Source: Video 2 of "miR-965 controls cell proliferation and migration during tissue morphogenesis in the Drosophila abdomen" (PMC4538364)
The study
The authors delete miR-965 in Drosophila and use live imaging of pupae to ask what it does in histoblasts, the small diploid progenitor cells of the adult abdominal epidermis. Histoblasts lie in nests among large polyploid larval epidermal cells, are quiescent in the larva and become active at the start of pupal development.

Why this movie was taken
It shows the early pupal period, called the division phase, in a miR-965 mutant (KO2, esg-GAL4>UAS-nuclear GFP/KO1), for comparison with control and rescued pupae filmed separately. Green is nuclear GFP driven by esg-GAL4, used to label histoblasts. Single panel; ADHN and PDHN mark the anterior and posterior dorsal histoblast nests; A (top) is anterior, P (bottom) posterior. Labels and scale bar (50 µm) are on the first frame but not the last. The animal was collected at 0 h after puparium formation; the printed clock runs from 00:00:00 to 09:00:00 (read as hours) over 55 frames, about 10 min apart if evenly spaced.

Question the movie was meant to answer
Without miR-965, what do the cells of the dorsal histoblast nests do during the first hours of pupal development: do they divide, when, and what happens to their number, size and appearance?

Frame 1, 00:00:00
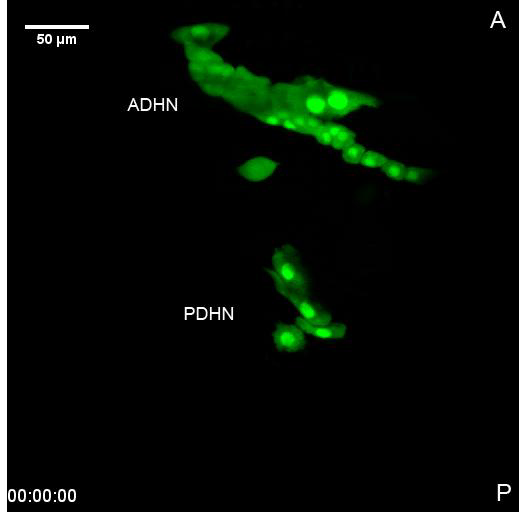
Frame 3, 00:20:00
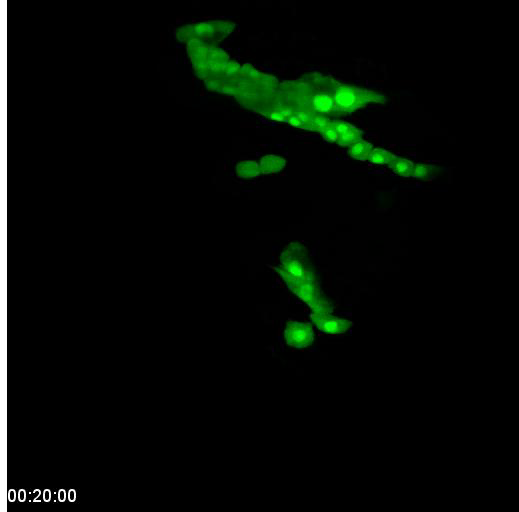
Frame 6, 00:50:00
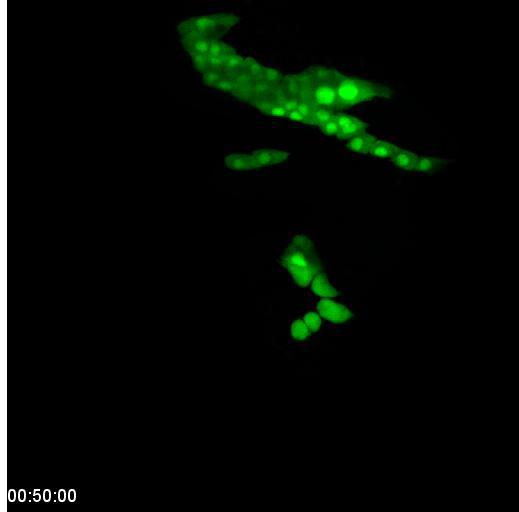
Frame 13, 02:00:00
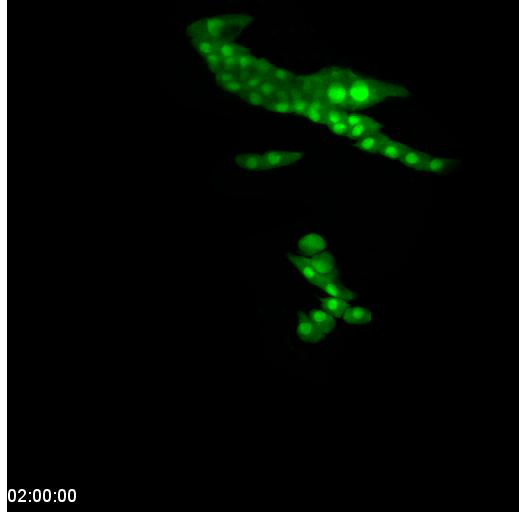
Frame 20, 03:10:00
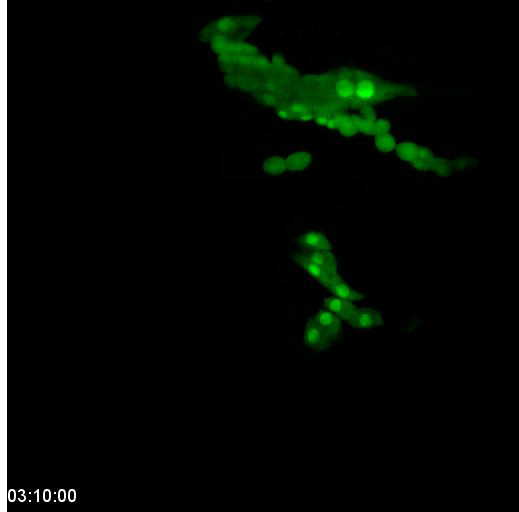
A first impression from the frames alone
A faint esg-driver-positive body travels posteriorly for about three hours, then stops beside the posterior nest. Seen: a weak, blurred patch near the tip of the anterior tail at 0:10–0:20 is progressively further posterior at 1:10, 1:40, 2:10 and 2:40. From about 3:50 it stays next to the posterior nest. By eye it covers roughly 80–100 µm, mostly between 1:00 and 2:40, while the nests hardly move, so stage drift does not explain it. When both nests shift posteriorly around 6:50–7:40, the patch does not follow them along that axis, which suggests another tissue layer. The notes do not mention it. Inference: it may be a migrating esg-expressing cell beneath the epidermis, for example a tracheal progenitor, or a labelled blood cell. Separate out-of-focus objects seen in succession remain possible.

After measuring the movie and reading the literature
Faint body drifts tailward, then stays put
In the one mutant fly pupa examined here that shows it, a faint blurred glowing patch near the skin progenitors moves about 90 micrometres towards the tail in under two hours and then stays put; because blurred bodies also move in a control pupa and one other, it is probably ordinary internal tissue, though what it is could not be tested.

What the patch is cannot be tested here: there is no depth information and no tissue marker. What can be said concerns one body in one mutant movie; its path was repeated in 0 of 5 other movies.

When the movie is brightened, a faint blurred patch lies to the side of the histoblast nests. It is real signal, 8 to 46 grey levels over a background of zero or one, roughly 10 to 17 µm across.

The first reader's path is mostly right, but shorter. In the first hour the patch makes no net posterior progress, though it shifts about 20 µm sideways. From 1:00 to 2:40 it moves 93 µm posteriorly while the nests shift 2 to 5 µm. From 3:50 to 6:40 it stays within a few micrometres. When the nests then move 22 to 26 µm posteriorly it does not follow; later it shares most of their sideways drift. It therefore seems to belong to the animal but to another layer.

The record is imperfect. The patch is missing in frames 6 and 13, a straight diagonal edge slices it in frames 18 to 22, and it brightens severalfold with time. Most background pixels are exactly zero, unlike Video 8, and the Methods mention Photoshop. I infer thresholding or blacking out. Continuity is likely, not proven.

Two of five other movies also show moving blurred bodies. In control Video 1 one crosses a corner; in string-overexpression Video 8 one with an arching arm moves anteriorly and vanishes. So movement of such bodies does not require the mutation. Whether they are the same tissue is unknown. The other three, including a second mutant movie, showed none, but dim signal is clipped there.

I favour, at about even odds, an internal esg-GAL4-positive structure displaced by organ or body movement. Late on it is a bright head on a thin thread, and the driver is active in gut and tubules. The long one-way run and parking count against this.

The strongest rival is the reader's own. Tracheal progenitors are labelled by esg-GAL4 lineage tracing and move posteriorly at this stage, but the published speed is roughly twice this one, and the stall and parking fit poorly. A blood cell has little support.

The text passages read, Methods and Figure 3 do not mention the patch. It is a genuine but probably ordinary bystander.

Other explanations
Tracheal progenitors moving posteriorly along the dorsal trunk, about 25% (untested: no tracheal marker). For: posterior migration at 0-3 h APF; esg-GAL4 lineage labels tracheal progenitors. Against: published speed about 0.5 metamere/h; here about 0.2, using a rough 260 µm segment length read from one nest entering at the lower edge of frame 55. No net posterior progress in the first hour, and parking from about 3:40, whereas published progenitors go on to replace Tr6-Tr10. Mutant growth could be slow, so the speed mismatch is not decisive.
Separate objects seen in succession, about 15%. For: missing in frames 6 and 13, truncated in 18-22, brightness rises severalfold. Against: 261 to 282 across frame 13 fits one smooth path, similar size.
Single blood or other wandering cell, about 6%. For: roughly 10-17 µm across, changing outline. Against: hours of parking, thread; I found no evidence that esg-GAL4 labels haemocytes.
Reflection, drift or noise, about 2%. Against: nests still in A-P during the run; patch partly shares the late sideways drift. For: it held its place in the field from 3:50 to 7:30 while the nests moved.

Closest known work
Nearest: PMC9122933 (opened by keyword): Tr4/Tr5 tracheal progenitors move posteriorly on the dorsal trunk at pupariation, about 0.5 metamere/h. Same direction and stage; slower, first-hour stall and parking here. What is left as new is only a single unidentified body with that different timing.
PMC12148326 (opened): the same migration at 0-3 h APF, unambiguously posterior in controls.
PMC10917797 (opened by keyword): Esg in the spiracular branch; esg-GAL4 lineage tracing labels tracheal progenitors; no pupal track.
PMC7050688 (opened by keyword): Tr4/Tr5 tracheoblasts proliferate and migrate posteriorly.
PMC11053112 and PMC9122315 (opened by keyword): esg-GAL4 in gut, tubules and other adult tissues; not their pupal movement.
PMC10069774 and PMC3863427 (abstract openings only): migrating fat-body precursors and haemocytes; no esg link seen.

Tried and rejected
Stage drift: rejected for the run (nests 2-5 µm along A-P). Fixed reflection: unlikely, not excluded for 3:50-7:30 alone. First automatic trackers locked onto the anterior tail or nest edges; discarded for the patch. The track in a check is seeded from the segmentation in a check, so it is not a blind linkage, and the frame-4 centroid lies near the nest edge. The transient-object search was uninformative in Video 4 because histoblasts move. Mutant-specific effect: unsupported, one animal, and moving bodies exist in control Video 1 and UAS-stg Video 8. An earlier draft gave the Video 1 step as 58 µm; it is 58 px, about 45 µm, and called Video 8 clearly faster, which its steps do not show.

